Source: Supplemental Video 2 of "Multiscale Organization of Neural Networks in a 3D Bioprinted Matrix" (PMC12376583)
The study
The authors mix primary cortical cells from embryonic day 18 Sprague-Dawley rats with a gelatin methacryloyl (GelMA) hydrogel, print the mix layer by layer, crosslink it with 405 nm light and culture it. They examine the structure, activity and gene expression of the printed tissue.

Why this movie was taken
It is part of the calcium imaging of the printed tissue, at the scale of many neural clusters (cell aggregates) in one field. Cells are loaded with the calcium dye Fluo-4 AM (brighter when calcium rises) and filmed live by laser scanning confocal microscopy. There is a single panel; the dark blue to red colours are presumably a false-colour scale of dye intensity, with no key shown. Recordings in the paper last 5 min, but this movie's frame interval, culture age and scale are not given, and no clock or scale bar is visible in the frames shown. The text mentions no drug for this movie, so the tissue is presumably untreated.

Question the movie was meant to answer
Does the calcium signal change over time in the printed tissue, where, and how do any changes in different places relate in time?

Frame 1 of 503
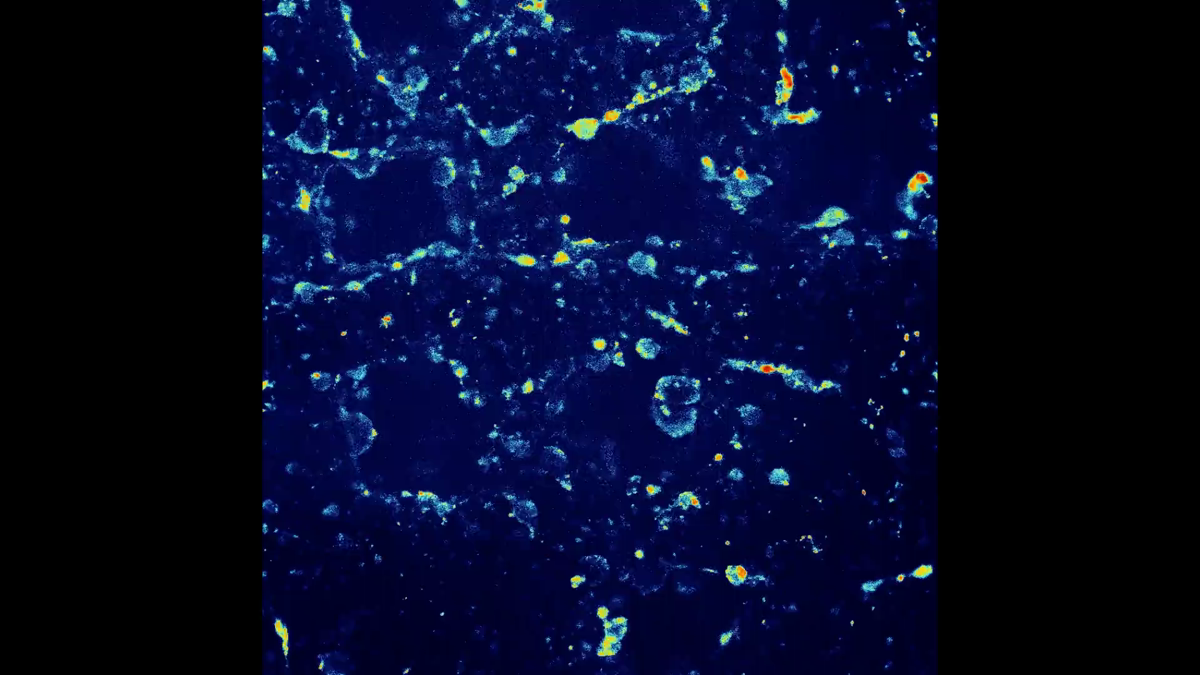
The rat cortical cells form a sparse network in the GelMA gel: rounded bodies and clusters, some strung together along thin processes, surround dark gaps that are probably cell-free gel or spaces in the print. At embryonic day 18 the cortex yields mostly young neurons, with some progenitors and glia, but Fluo-4 does not tell these apart. Living cells cleave the AM ester and trap the dye, which then brightens as cytosolic calcium rises. In neurons, firing opens voltage-gated calcium channels and calcium enters within milliseconds, while pumps and exchangers clear it over roughly a second. Glutamate receptors and release from the ER can add to the rise, and glia typically signal more slowly. If synapses link the clusters, separate places should brighten together or in sequence; unconnected cells should flicker independently.

In this opening frame most clusters and processes give a low to moderate signal, which looks like a resting baseline. A minority of compact bodies, and short stretches along the strands, are much brighter. These could be cells caught mid-transient, but heavy dye loading, thicker cell material or dying cells with persistently high calcium would look the same. Several large rounded structures are dim inside with a brighter rim, perhaps cells around a poorly loaded core. Only changes over time can separate activity from fixed brightness.

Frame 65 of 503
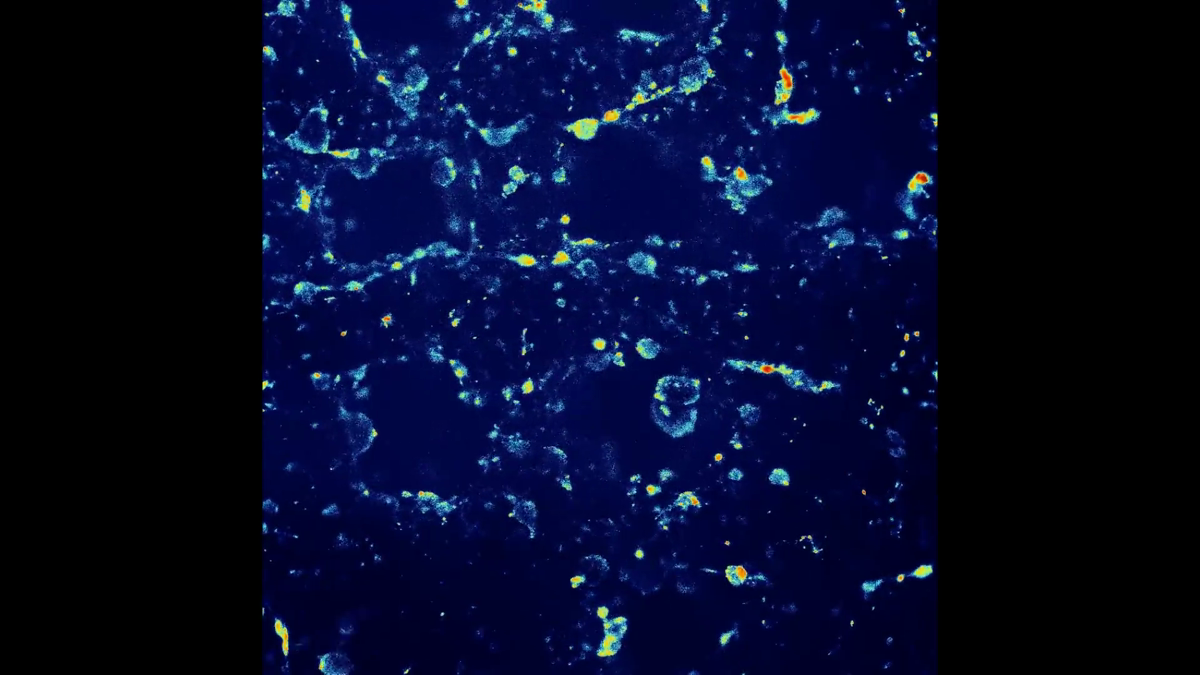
Individual cells are now firing calcium transients against a mostly steady background, so the tissue is spontaneously active, but only locally. The rounded cell and the oblique process near the centre that opened bright, in separate places, have both dropped toward baseline by frame 12, which suggests they were caught mid-transient. The process then rises again at frames 26 and 51, so it fires at steady intervals. Two neighbouring round cells brighten together at frame 9 and again at frame 48; the repeat makes shared input or direct coupling more likely than chance. A rounded cell in a distant small group peaks at frame 51 and has faded. A cell at the lower edge of the field and a separate thin, vertical process above the lower gaps are brighter now.

Each acquired image is held for two or three frames, so finer timing cannot be read. Rise and clearance without lasting change fit bursts of firing in neurons, although glial signals remain possible. Most of the brightest bodies never changed, so their signal probably reflects heavy dye loading or sustained high calcium. No network-wide event appears.

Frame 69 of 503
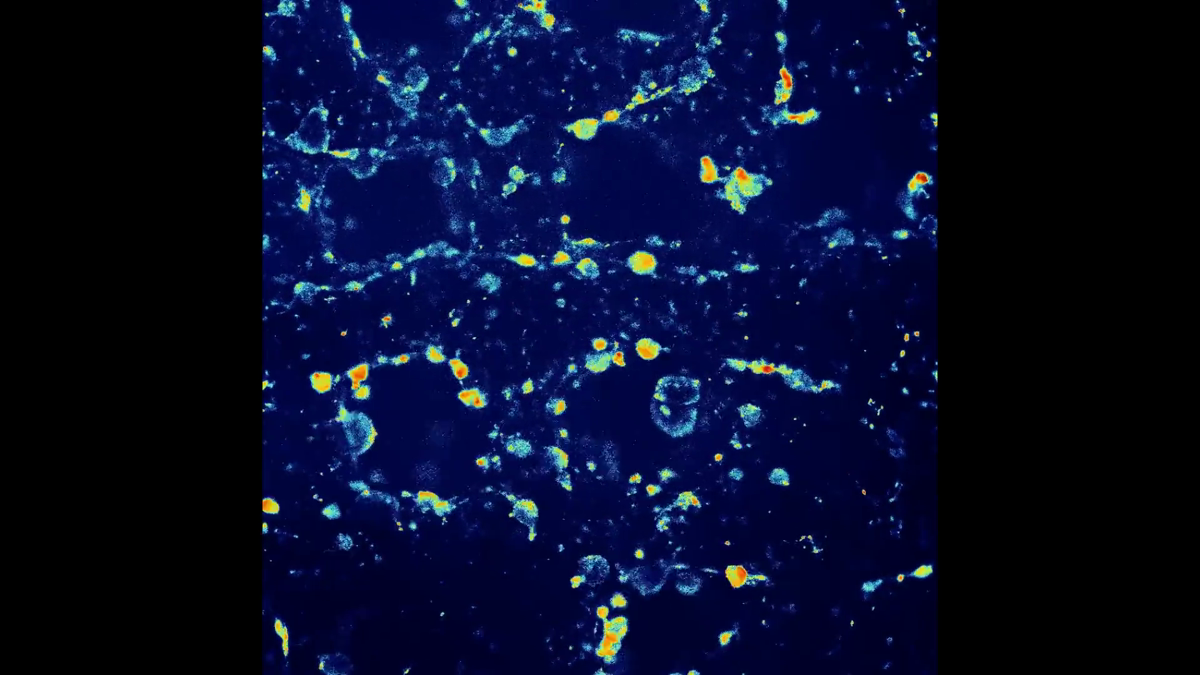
Many clusters have just fired together, the first coordinated event here and strong evidence that much of the printed tissue is functionally coupled. Calcium stays near baseline through frame 68, apart from fading local transients, then jumps between one acquired image and the next in cells lining the large lower-left gap, in round cells near the centre, in the cluster above and to the right of the central strand, and in the lowest clusters. With no intermediate image, neither an initiating cluster nor a direction of spread can be read.

Such a jump across separated groups suggests a synaptic network burst. In rat cortical cultures AMPA receptors start and spread such bursts and NMDA receptors sustain them (PMC6742722), with calcium also entering through voltage-gated channels. A slow glial wave is less likely, though the unknown image interval leaves it possible.

Participation is incomplete: the upper strands, the cells at the right-hand edge and the double-ringed structure barely change, while the right-hand elongated cluster rises moderately. The silent cells may be uncoupled or non-neuronal, or, for the uppermost cells, scanned before the burst began.

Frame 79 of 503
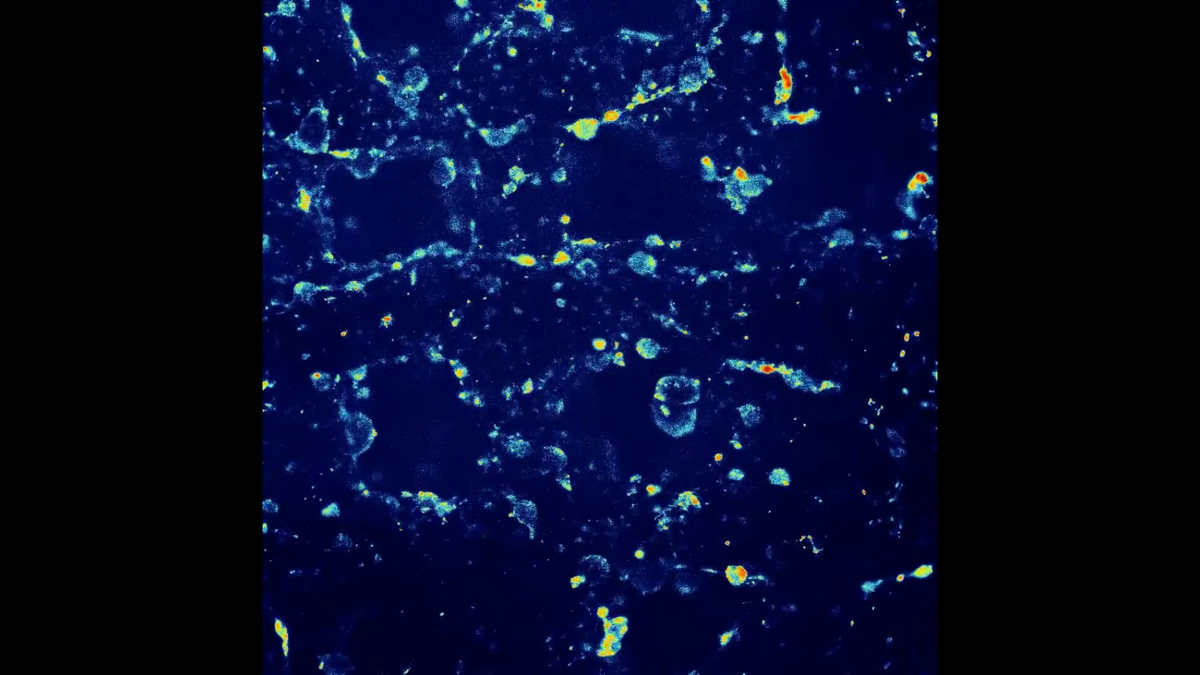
The network burst is over and the cells are clearing its calcium, with only a few scattered followers firing. Around the large gap, signal roughly halves with each acquired image, from frame 69 to 71 to 74, and is low in most participants by frame 79. This fits spikes stopping while pumps, Na⁺/Ca²⁺ exchange and ER uptake remove calcium; synaptic depression and calcium-activated potassium currents probably end such bursts.

Recovery differs between cells: the large round cell on the central strand has lost over half its rise by frame 71, whereas one at the gap's corner keeps about two-thirds. Initial load, calcium buffering or continued firing could explain this.

A dim cell just outside the gap, already rising at frame 69, peaks at 71. Two small bodies on the central strand start only at frame 71, and the pair of round cells that fired together before the burst follows at frame 74, so these may be delayed recruits. The oblique process near the centre rises at frame 76, 25 frames after its last transient, so it is probably keeping its own schedule. The persistently bright bodies barely change, so clearance is confined to cells that fired, arguing against bleaching or focus drift.

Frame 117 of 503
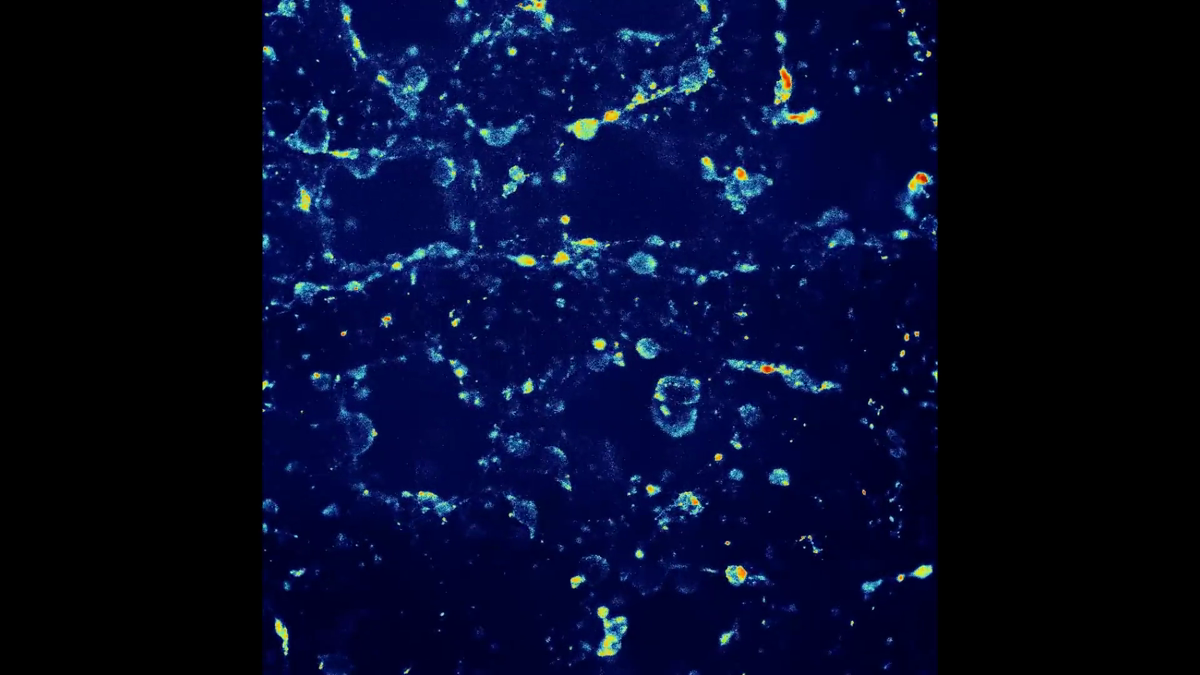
The tissue has returned to sparse local activity after the network burst, and the clearest new event is in the double-ringed structure. Calcium rises around its upper ring by frame 85, strongly on the side facing away from the large gap, is mostly cleared by frame 92 and is near baseline by frame 98. The lower ring barely changes, so the two are probably separate cells or cell groups with little calcium exchange. This corrects the idea that the structure might simply be inactive: part of it can signal, but it did so well after the burst, perhaps through local input or slower glial-type release from the ER.

The oblique process near the centre fires again at frame 99, about 25 frames after its last transient and without its neighbours. The vertical process above the lower gaps repeats at frame 106. Such regular solo firing suggests intrinsic excitability.

In the current frame, a cell on the central strand and a small one near the lower-left edge are brighter, while their neighbours stay quiet. No second burst appears, consistent with network refractoriness or simply insufficient coincident input.

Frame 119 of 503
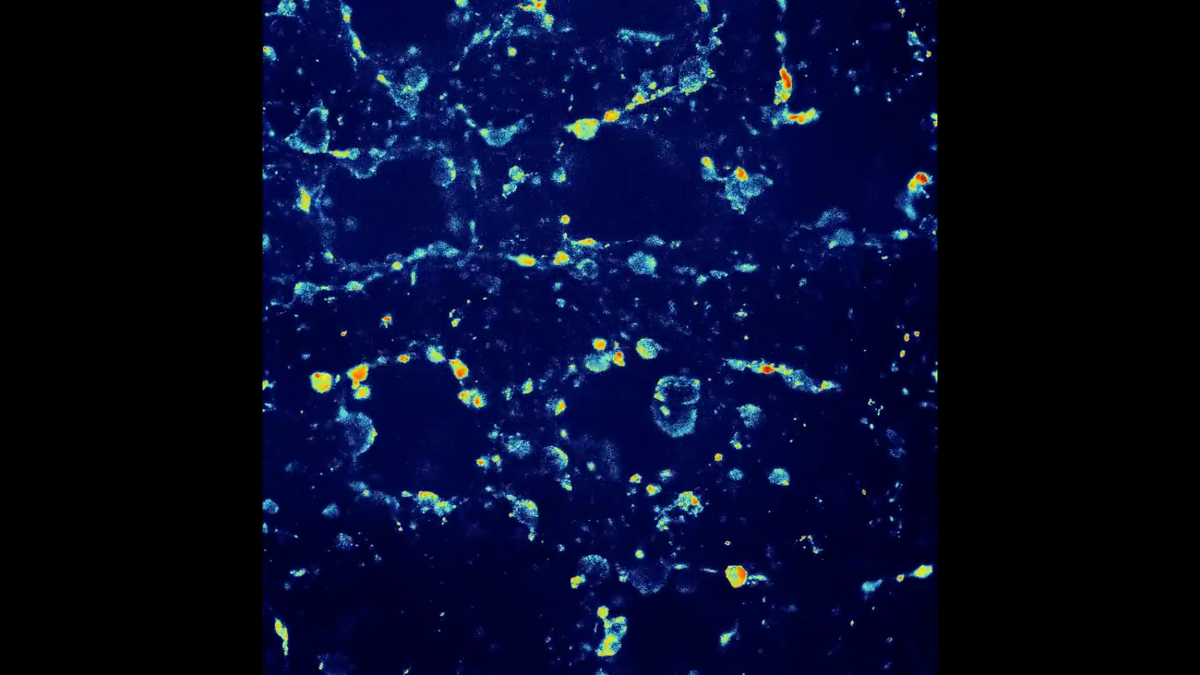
The network has fired a second coordinated burst, 50 frames after the first, so synchrony is a recurring behaviour of this tissue and not a chance coincidence. Calcium stays near baseline through frame 118, then in a single new image rises strongly in cells along the upper border of the large gap, in small cells between the two gaps, along the central gap's upper border and in a large cell well below them. Nearly all of these cells fired before, which suggests stable connections, probably recurrent glutamatergic synapses that fire again once synaptic vesicles and excitability recover. The common onset still hides any initiator or direction of spread.

The burst is smaller than the first. The round cell beside the double-ringed structure rises only weakly. The round cell on the central strand, the cluster above it to the right, the left-edge cell and the lowest paired clusters do not join. Their links to the gap cells are probably weaker, or they had not fully recovered.

The upper strands and the double-ringed structure again show no clear response. Their repeated absence makes weak or missing coupling more likely than scan timing for the upper cells. The double-ringed structure's earlier transient therefore probably reflects separate, local signalling.

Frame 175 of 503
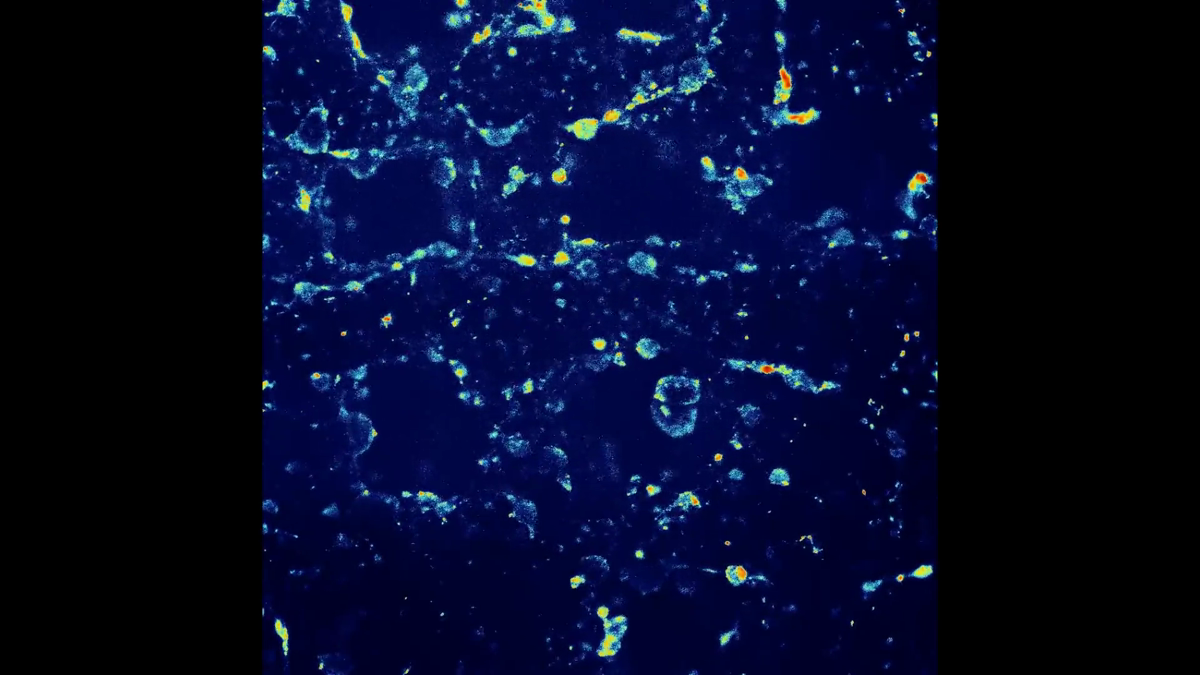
The upper strands, silent in both earlier bursts, are now firing together, while the cells around the large lower gap stay at baseline. The tissue therefore seems to hold at least two partly independent assemblies. After the second burst, the gap-border cells clear most of their calcium by frame 128. A small subset then fires together at frame 141: cells at the lower-left gap's right corner and several between the two lower gaps, all members of both earlier bursts. Such a partial event suggests that ignition can stay local when recovery or input is insufficient.

Elsewhere firing is scattered. The oblique central process keeps its 25-frame rhythm at frames 126 and 151, and the pair of round cells fires at 123 and 153.

In the current image, which began at frame 174, calcium is up in the upper-left strand, the cluster and short processes along the upper edge, and a round cell lower down that also fires alone. This corrects the suggestion that the upper cells might be non-neuronal: they are excitable and coupled to each other, with links to the lower group perhaps too weak to recruit it. Alternatively, activity will spread down, or the scan passed the lower cells before they fired.

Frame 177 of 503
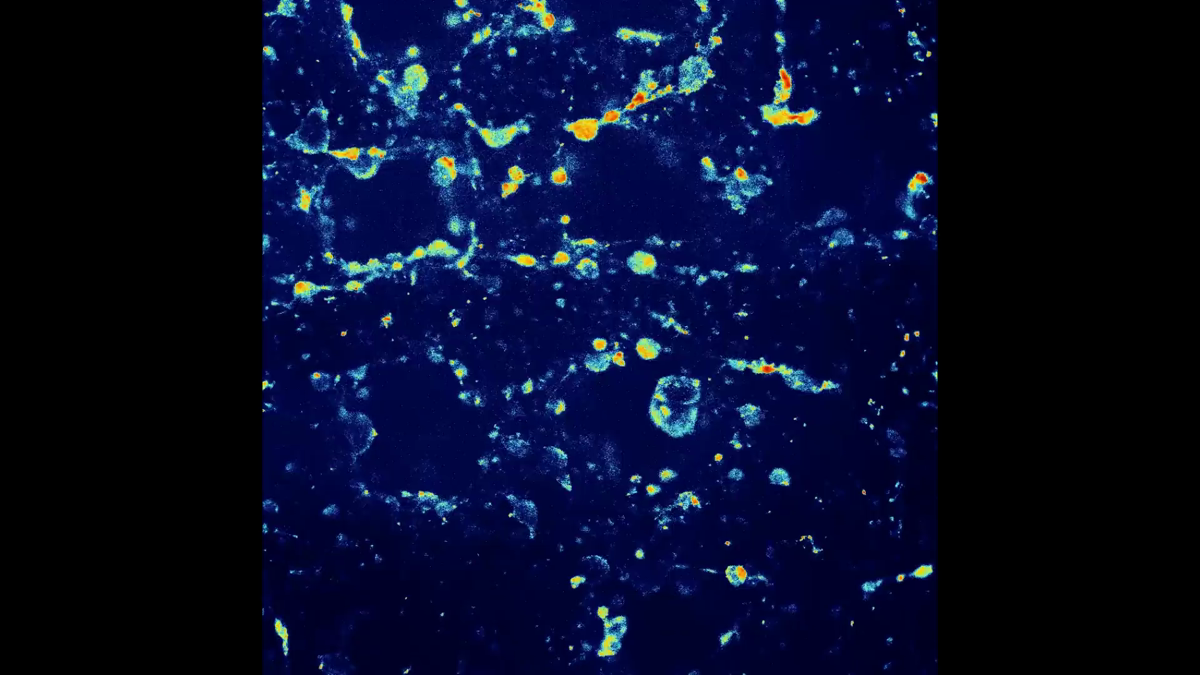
The burst has spread well beyond the upper cells, so what looked like a separate assembly was the first visible part of a much wider network event. In the next acquired image, at frame 176, calcium jumps in the oblique upper strand, the cells bordering the upper-left gap, the central strand, the cluster's L-shaped neighbour on the right and the round cells near the centre. The central gap's upper border rises too, though it belonged to the earlier lower bursts. This corrects my suggestion that links to the lower group were too weak to recruit it: at least its central members can be reached.

The uppermost strand and short processes, already raised at frame 175, hold almost the same level now. Recruitment from the upper cells downward, probably by chains of excitatory synapses, would fit the order, but so would a single onset late in an upward scan. Only one image separates the two groups, so these cannot be distinguished.

The double-ringed structure brightens mainly along its lower ring, so that part may receive network input. Both borders of the lower-left gap and the lowest clusters, which fired in the first burst, remain quiet, so recruitment is still incomplete.

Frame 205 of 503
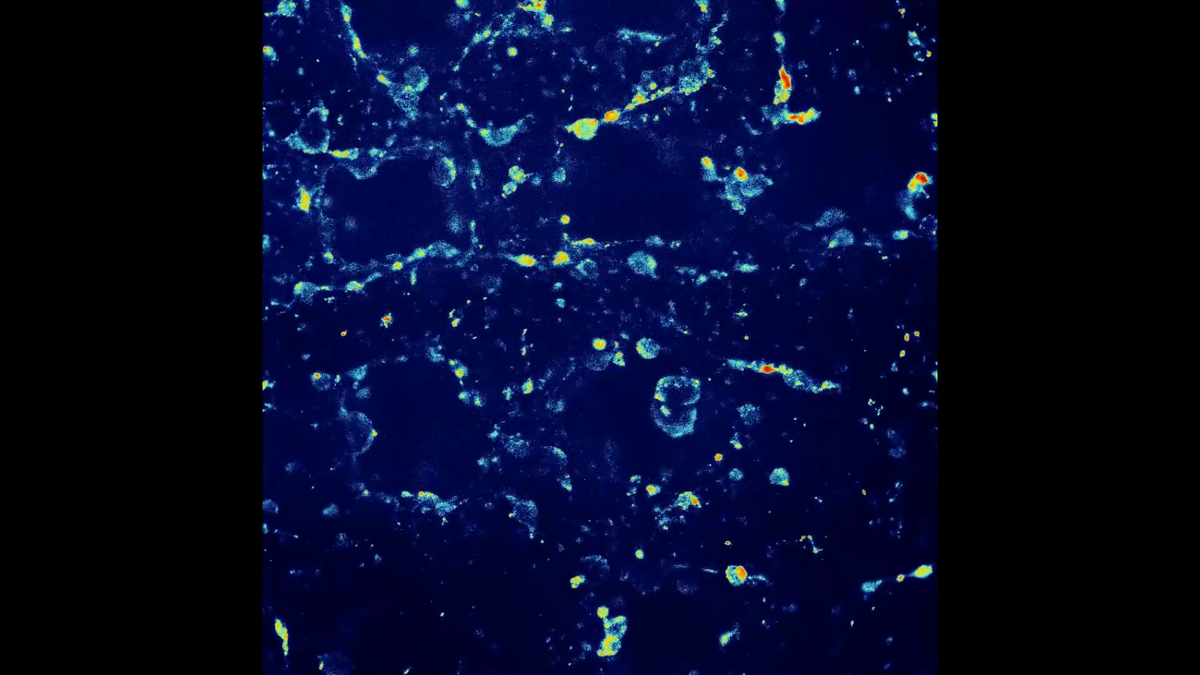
The network burst has ended without spreading further, and the cells have cleared its calcium. The lower-left gap's cells and the lowest clusters never joined, although they fired in the first burst. Recruitment therefore stopped short of them this time, perhaps because excitatory links from the upper side are weak, not because these cells are unconnected.

Signal falls most by frame 182 in the gap-border cells, central strand and oblique upper strand, and is near baseline by about frame 191. The round cell at the strand's end clears faster, and a curved cell above the upper-left gap more slowly, perhaps through differences in buffering, load or continued firing. One arm of the right-hand L-shaped cluster also dims beside parts that stay bright, so some of its cells had fired while others hold a steady signal.

Local activity has resumed. One cell at the lower-left gap's corner fires strongly alone at frame 189. The oblique central process fires at frame 198, about 25 frames after a transient that coincided with the burst, so the burst did not shift its rhythm. The small vertical process above the lower gaps is now active. None recruits its neighbours, consistent with network refractoriness or too little converging input.

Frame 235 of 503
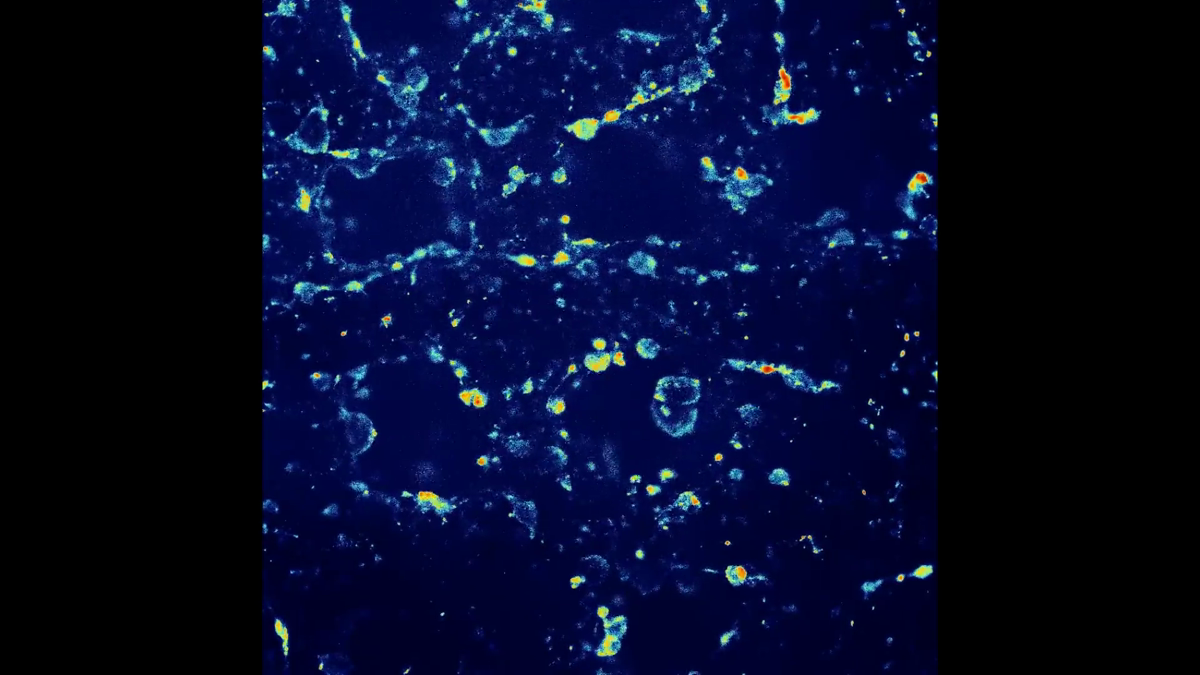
A lower group of cells is now firing together, the fourth broad coordinated event. The cells between the two lower gaps, including the large round one on the central gap's upper border, those at the lower-left gap's right corner and those along its lower edge, were at baseline at frame 230. The upper strands, the central strand and the double-ringed structure stay quiet. The lower assembly can apparently ignite without the upper cells, so burst initiation probably shifts between sites. However, this could be an early phase that will still spread, and the order of onset within the group is unresolved.

The right-corner and between-gap cells are the ones that fired by themselves at frame 141, so they may form an easily ignited core. The lower-edge cells sat out the last burst but fired in the first two, which suggests that recruitment depends on where a burst starts.

Beforehand only brief local transients occurred: two neighbouring round cells around frame 213, the oblique central process around 224, again on schedule, and an upper round cell around 228. Broad events roughly 50–60 frames apart suggest a recovery period, probably synaptic replenishment, plus chance ignition.

